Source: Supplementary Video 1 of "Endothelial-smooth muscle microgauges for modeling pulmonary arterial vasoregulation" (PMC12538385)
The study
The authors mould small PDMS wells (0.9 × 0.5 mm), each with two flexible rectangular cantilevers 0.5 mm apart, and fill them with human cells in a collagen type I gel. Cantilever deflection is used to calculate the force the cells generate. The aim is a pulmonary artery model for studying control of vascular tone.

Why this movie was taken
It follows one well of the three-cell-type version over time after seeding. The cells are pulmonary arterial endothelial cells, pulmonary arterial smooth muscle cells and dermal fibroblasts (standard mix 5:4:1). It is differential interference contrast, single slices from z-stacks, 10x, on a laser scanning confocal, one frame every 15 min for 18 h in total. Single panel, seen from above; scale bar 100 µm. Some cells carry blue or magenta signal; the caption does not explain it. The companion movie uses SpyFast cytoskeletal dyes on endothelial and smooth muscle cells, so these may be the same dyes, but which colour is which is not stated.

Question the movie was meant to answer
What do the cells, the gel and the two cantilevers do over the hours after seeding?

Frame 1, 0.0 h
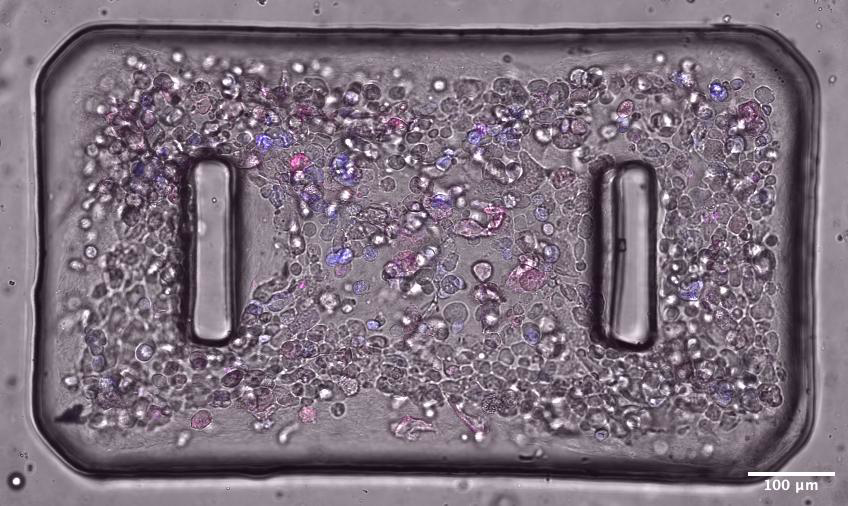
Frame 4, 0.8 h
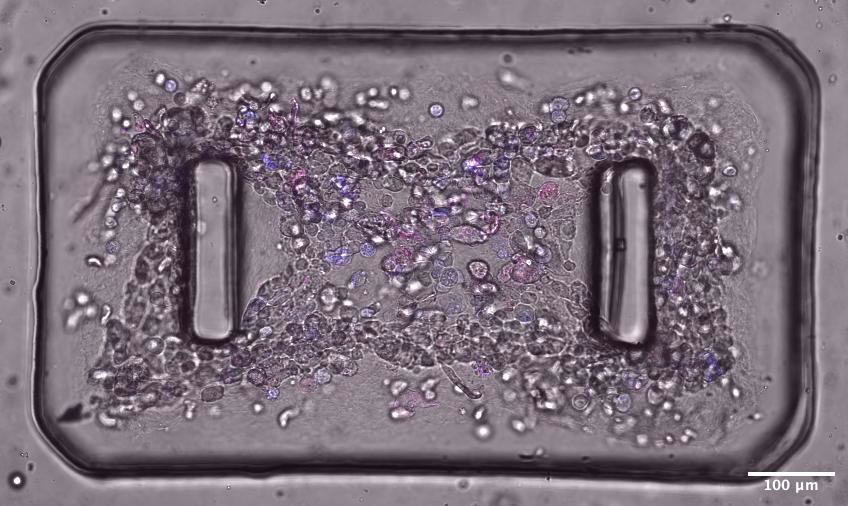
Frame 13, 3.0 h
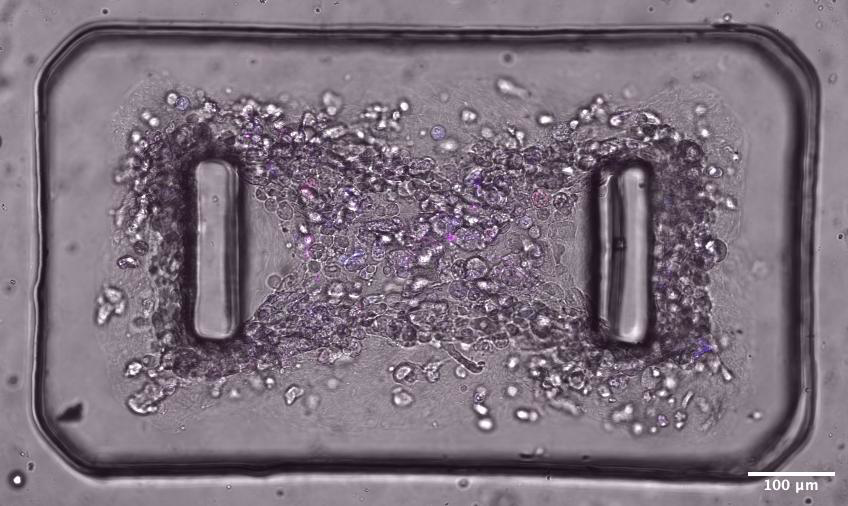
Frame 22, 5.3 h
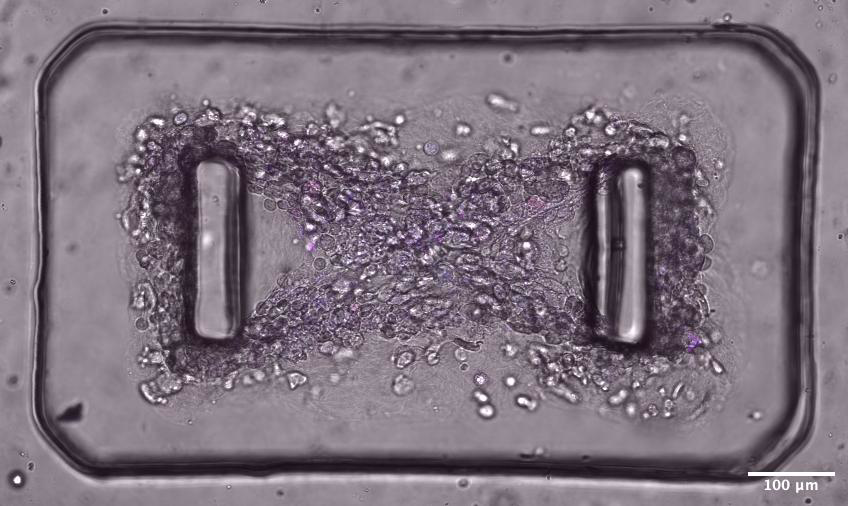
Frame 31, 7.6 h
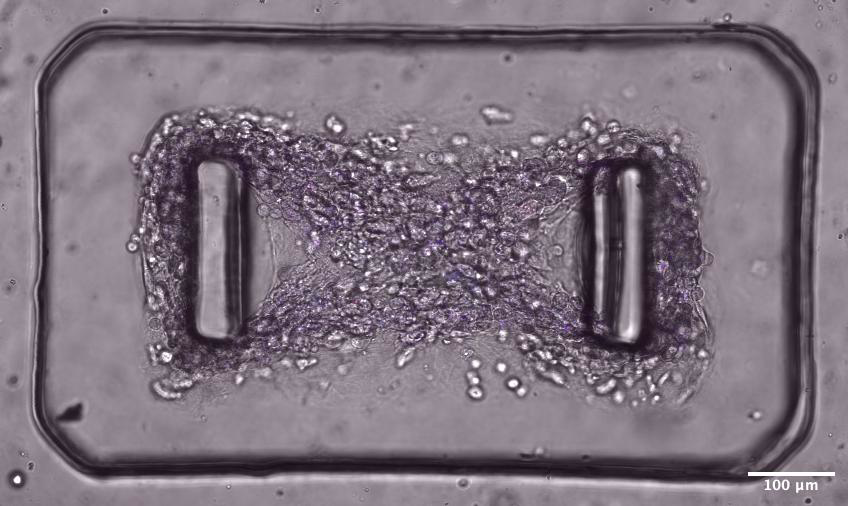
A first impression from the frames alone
The cell mass retreats first; the stray cells outside it are towed later. Seen: during the first hour the main edge pulls away by tens of µm while the stray cluster hardly moves. The cluster then travels inward by about 35 µm by 3 h and a similar distance by about 5 h, without elongating. Inference: there may be two mechanical phases. In the first, cells condense by sliding relative to the surrounding gel or breaking free of it; in the second, the gel around them is coupled and carried along. The alternative is that the strays sit on the floor or wall at first and are later released.

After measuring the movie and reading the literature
One outlying cell clump trails the shrinking gel
As a cell-filled collagen gel shrinks off its well wall, one blurred outlying clump moves inward more slowly than the main mass for an hour, but the visible collagen beside it is already moving with the mass, so the cells are not first sliding through a still gel.

The well holds a cell-filled collagen gel that shrinks from the wall and gathers around two posts. The first reader proposed that cells first slide inward through the gel and only later couple to it, towing a clump of rounded strays.

The decisive tests, beads and the height of each stray, cannot be run on one DIC slice. I could track the gel's own fine texture, after removing static shading.

The first-hour difference is real for this clump. It moves about 11 µm after drift correction, against about 26 µm for an edge cell. By 3 h it has moved about 42 µm and by 5 h about 76 µm, as the reader said. Its hourly movement, about 11, 20, 11, 22 and 13 µm, is uneven and slower at first, but it never rests.

The gel contradicts the proposed first phase. Over frames 2-6, 38 of 42 gel patches on this side move inward, including 16 of 16 at the clump's own distance from the wall. Over the first frame interval the evidence is weaker: 26 of 40 move inward, 11 stay still and 3 read outward. The still patches lie mostly by the wall or at a fixed blemish. Overlapping patches are not independent.

The same test went partly against my first reading. In hour 1 the in-focus gel moves about 19-20 px where the clump moves 9-13, so the clump lags the visible gel too. In the next two hours they nearly agree: 20 against 18 px, then 12 against 10. The clump therefore does become better matched to the gel, as the reader's second phase says, but the gel was not still before. The clump is blurred early, so I favour a different height with less early motion. Brief partial holding by floor or wall, the reader's own alternative, remains possible. Height and cause are untested.

The lag is not general. Two of two other left strays cover 21 px in hour 1, near the edge cell's 24. Six of six strays elsewhere move in their first tracked hour; four are fastest then, one is slow and steady, and one peaks in its third hour. Tracking there begins at frame 3, so their first half hour is untested. Two of two debris objects stay fixed. Video 2 is a weak test: three of four followed outliers start at once and one is unresolved.

The paper shows cells gathered in (Fig. S5) and calls the motion migration along parallel tracks; it does not discuss a lag. Graded matrix displacement and passive dragging are established. What remains is one trailing clump in one well: a mechanical detail of low interest.

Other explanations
1. Cells first slide through, or break free of, a stationary gel (about 5%). For: frame 1-2 gel matches are weak, with 11 of 40 still, mostly at the wall or a fixed blemish. Against: 38 of 42 gel patches move inward over frames 2-6.
2. Cluster partly held by floor or wall, then freed (about 15%; full sticking under 5%). For: it starts by the wall, lags in-plane gel in hour 1 and matches it later. Against: about 11 µm of motion in hour 1, while 2 of 2 debris objects do not move; wells are pluronic-treated. The reader named this alternative; height data would decide between it and the height view.
3. Active crawling (under 5%). Against: the cluster keeps its arrangement, does not elongate, and moves close to gel speed after hour 1.
4. Drift or focus change alone (under 3%). Drift is about 2 px against tens of px.

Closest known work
Nearest: PMC6478854 (passages read). Myofibroblasts on collagen make displacement fields, measured with beads, that are largest near the cell and spread over hours; passive dragging is separated from active migration. Same: graded matrix motion and passive carriage. Different: isolated cells on a gel surface. Left as new: only that one clump in a post microtissue trails the in-focus gel for an hour.
PMC13768457 (passages read): matrix landmarks move toward tumour spheroids, some regions later. Different system, over days.
PMC5001707 (passages read): fibroblast-collagen microtissues on posts; concerns fibronectin and surface accumulation.
PMC7537788 (passages read): micro-gel contraction kinetics by area; no strays.
PMC6702460, PMC11069407: seen in searches, not opened.

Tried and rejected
Gel-edge detection by texture threshold returned the search limit in every frame. Gel patches without background subtraction locked onto static shading near the wall and read zero, so they were replaced. Sorting patches into cells and gel by contrast left almost no gel. A focus score on the cluster was not used because it gave no clean trend. My earlier statement that strays ride at about local gel speed was too broad: a check shows this cluster lagging the in-plane gel in hour 1. An earlier single patch, (72,285), had seemed to match the cluster but probably locked onto it.

